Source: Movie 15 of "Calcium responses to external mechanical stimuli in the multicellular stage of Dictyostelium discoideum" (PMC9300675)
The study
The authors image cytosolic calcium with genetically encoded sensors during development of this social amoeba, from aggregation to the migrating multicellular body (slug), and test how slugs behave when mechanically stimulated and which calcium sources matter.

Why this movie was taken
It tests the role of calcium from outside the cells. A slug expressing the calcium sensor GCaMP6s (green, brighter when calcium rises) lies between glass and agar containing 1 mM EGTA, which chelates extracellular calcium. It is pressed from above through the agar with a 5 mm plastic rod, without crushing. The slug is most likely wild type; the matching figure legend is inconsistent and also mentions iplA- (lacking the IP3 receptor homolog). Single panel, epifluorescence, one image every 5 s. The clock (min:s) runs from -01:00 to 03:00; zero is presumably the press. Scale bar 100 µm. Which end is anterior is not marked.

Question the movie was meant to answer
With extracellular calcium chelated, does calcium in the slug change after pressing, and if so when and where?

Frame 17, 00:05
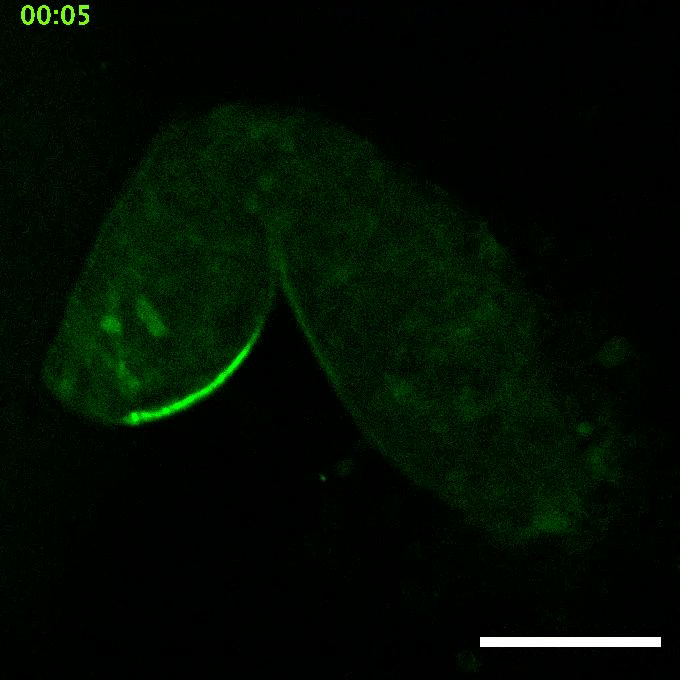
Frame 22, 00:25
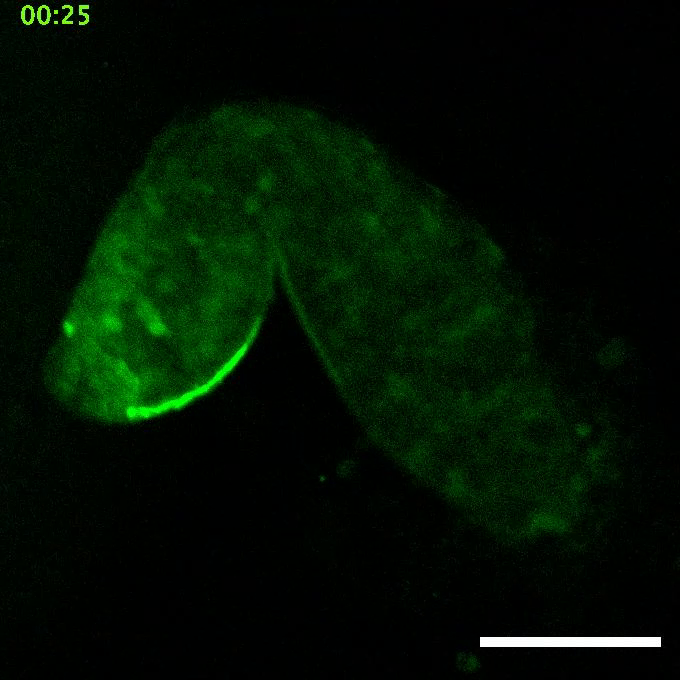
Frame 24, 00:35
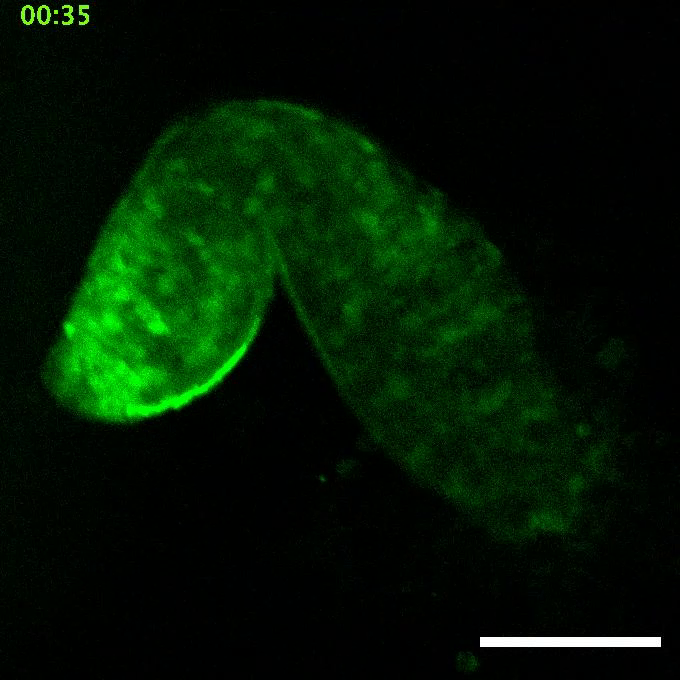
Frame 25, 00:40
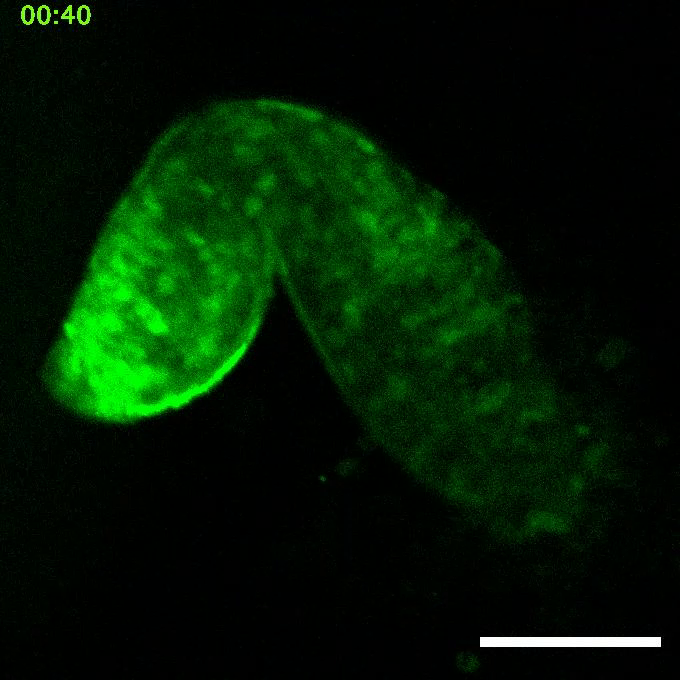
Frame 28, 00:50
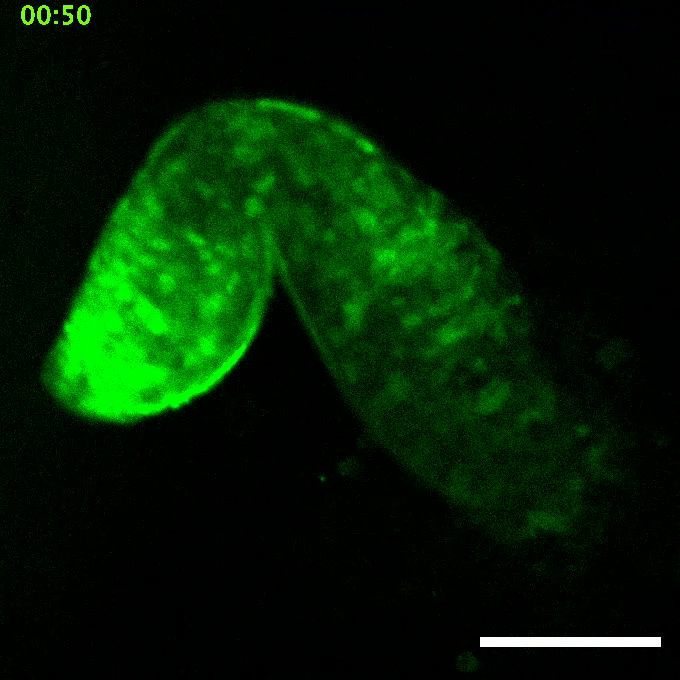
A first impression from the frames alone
The far rear is flattened but almost silent, with a fairly abrupt limit to the responding cells. The rear arm gains the most width at the press, yet its last third barely brightens while cells just ahead make large transients. From about 01:10 to 02:30 the bright mosaic ends across the arm rather than fading smoothly to the end. Visible deformation therefore does not predict the response. This could mark a cell-type or competence boundary, depleted stores, low sensor expression, or the edge of the effectively loaded area. Store release has been argued to differ between prestalk and prespore cells, but a boundary inside the presumed prespore region would not be explained by a simple prestalk-prespore split.

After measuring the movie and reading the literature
Pressed slug's calcium response fades towards the rear
When one Dictyostelium slug deprived of outside calcium was pressed, the calcium rise was large at the front and middle, weak in the rear third and nearly absent at its very end, in a graded fall rather than a clear boundary, and the rear was also widened less by the press than the middle.

The first reader saw a flattened, almost silent far rear with a fairly abrupt limit. The first test that matters cannot be run: the movie has no ionophore, markers, strain map or second EGTA slug, so any cause is open. The onset test, which could be run, went against my own earlier idea of a travelling front.

What is seen, in one slug, is a steep fall in amplitude. Of unselected cell-sized blocks, 63 of 65 at least doubled in brightness 55-110 µm along the arm, 39 of 44 in the next stretch, 7 of 20 after that, 8 of 38 in most of the rear third and 1 of 35 in the last 36 µm. Resting brightness is nearly even, so lack of sensor is unlikely for most of the rear.

'Almost silent' fits only the last 36 µm. Ahead of it, 36 of 38 blocks rose by more than 30% against noise of 3-4%, and the strip outside the slug stayed flat.

'Abrupt' is weak. No step is shared by the lateral strips. The strip-averaged profile does sharpen late, to about 32 µm at 150 s, but a rough limit already stands at nearly the same place at 70 s.

Timing adds something. The band just ahead of the rear rises slowly and peaks at a median 90 s; the rear peaks at 60 s. Yet all zones begin at 25-30 s and the rear response is not shorter than the band's. So this is slower rise in a band, not a wave that arrives and stops.

Deformation: the last third widened 1.12-1.39x against 1.38-1.51x at mid-arm, depending on threshold, so it is not the most flattened part. But the anterior widened only about 1.3x and responded most, so the reader is right that width alone does not set the response. The paper's scheme shows a round-ended rod on agar, and load was not measured.

The paper already reports weaker posterior responses without EGTA and plots them there and in iplA- slugs. It displays this slug's dark rear in Fig. 5a but plots only the anterior. Movie 12, without EGTA, also weakens rearwards, although its extreme rear is hard to measure against glare. Posterior tissue can respond to local touch in Movies 11 and 14.

My reading is the known front-to-back gradient, now seen under EGTA, perhaps with uneven load. The slow band is the only part I have not found in print, and it rests on one slug.

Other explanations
- Uneven load, 20%, could act together with the gradient. For: rear widening is lower at most thresholds. Against: the anterior arm widens only 1.24-1.37x over s 90-210 but responds most; half-maximum width shows little rear deficit at s 360. Width is a poor proxy for pressure.
- Cell-type or competence boundary, 10%. For: different kinetics on the two sides of s about 270. Against: no shared step across strips, no markers.
- Low sensor or dead cells at the very end, 5%. Against: F0 is flat; some rear cells double. The last 36 µm is not covered by that argument: only 1 of 35 blocks doubled.
- Local store depletion or stronger EGTA effect, 5%: untested.
- Artefact: saturation (10% of anterior pixels), black-level clipping and post-press settling distort folds. Scatter is unlikely: the strip beside the rear stays at 2.7-3.0.

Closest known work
Nearest, opened: PMC9300675, the source paper. Same: posterior weaker than anterior after a press; tip responses spread back. Left as new: the posterior of one EGTA slug, with a slowly rising band at s 200-250 and a nearly unresponsive last 36 µm.
PMC7007555 (opened at passages): single cells under load, calcium rise through Piezo and abolished by EGTA; no slug.
Abstracts only: PMC6478855, cAMP waves running back from the slug tip; PMC6345914, loss of cAMP oscillations in slugs. Abstracts only: PMC2845816 and PMC2726288, prestalk subtypes, no calcium. Older work on higher anterior calcium is known to me only as cited by the source paper.

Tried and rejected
- Travelling front that arrests: onset is nearly simultaneous.
- 'Brief' rear response: half-width does not differ from the band (p = 0.23).
- 'Early' rear onset: +20% time matches the tissue near the bend (median 25 s each); a low peak also makes half-rise look early.
- Block p values treat neighbouring blocks of one slug as independent, so they are not used as evidence.
- Pre-press baseline: thickness and focus change at the press, and frames 11-16 are clipped.
- First width mask included debris haze; replaced by three thresholds.
- Movie 12 by masked tenths: 1.45 in the ninth tenth, and 0.33 in the last, where the mask takes in background glare; so 'no step in Movie 12' is not secure. The point trace gives 2.5-fold at the end.
- Movies 10 and 13 axis traces: axes approximate; Movie 10's baseline was badly placed, so only its images are used.
- Literature searches: no rear calcium limit found in open papers.

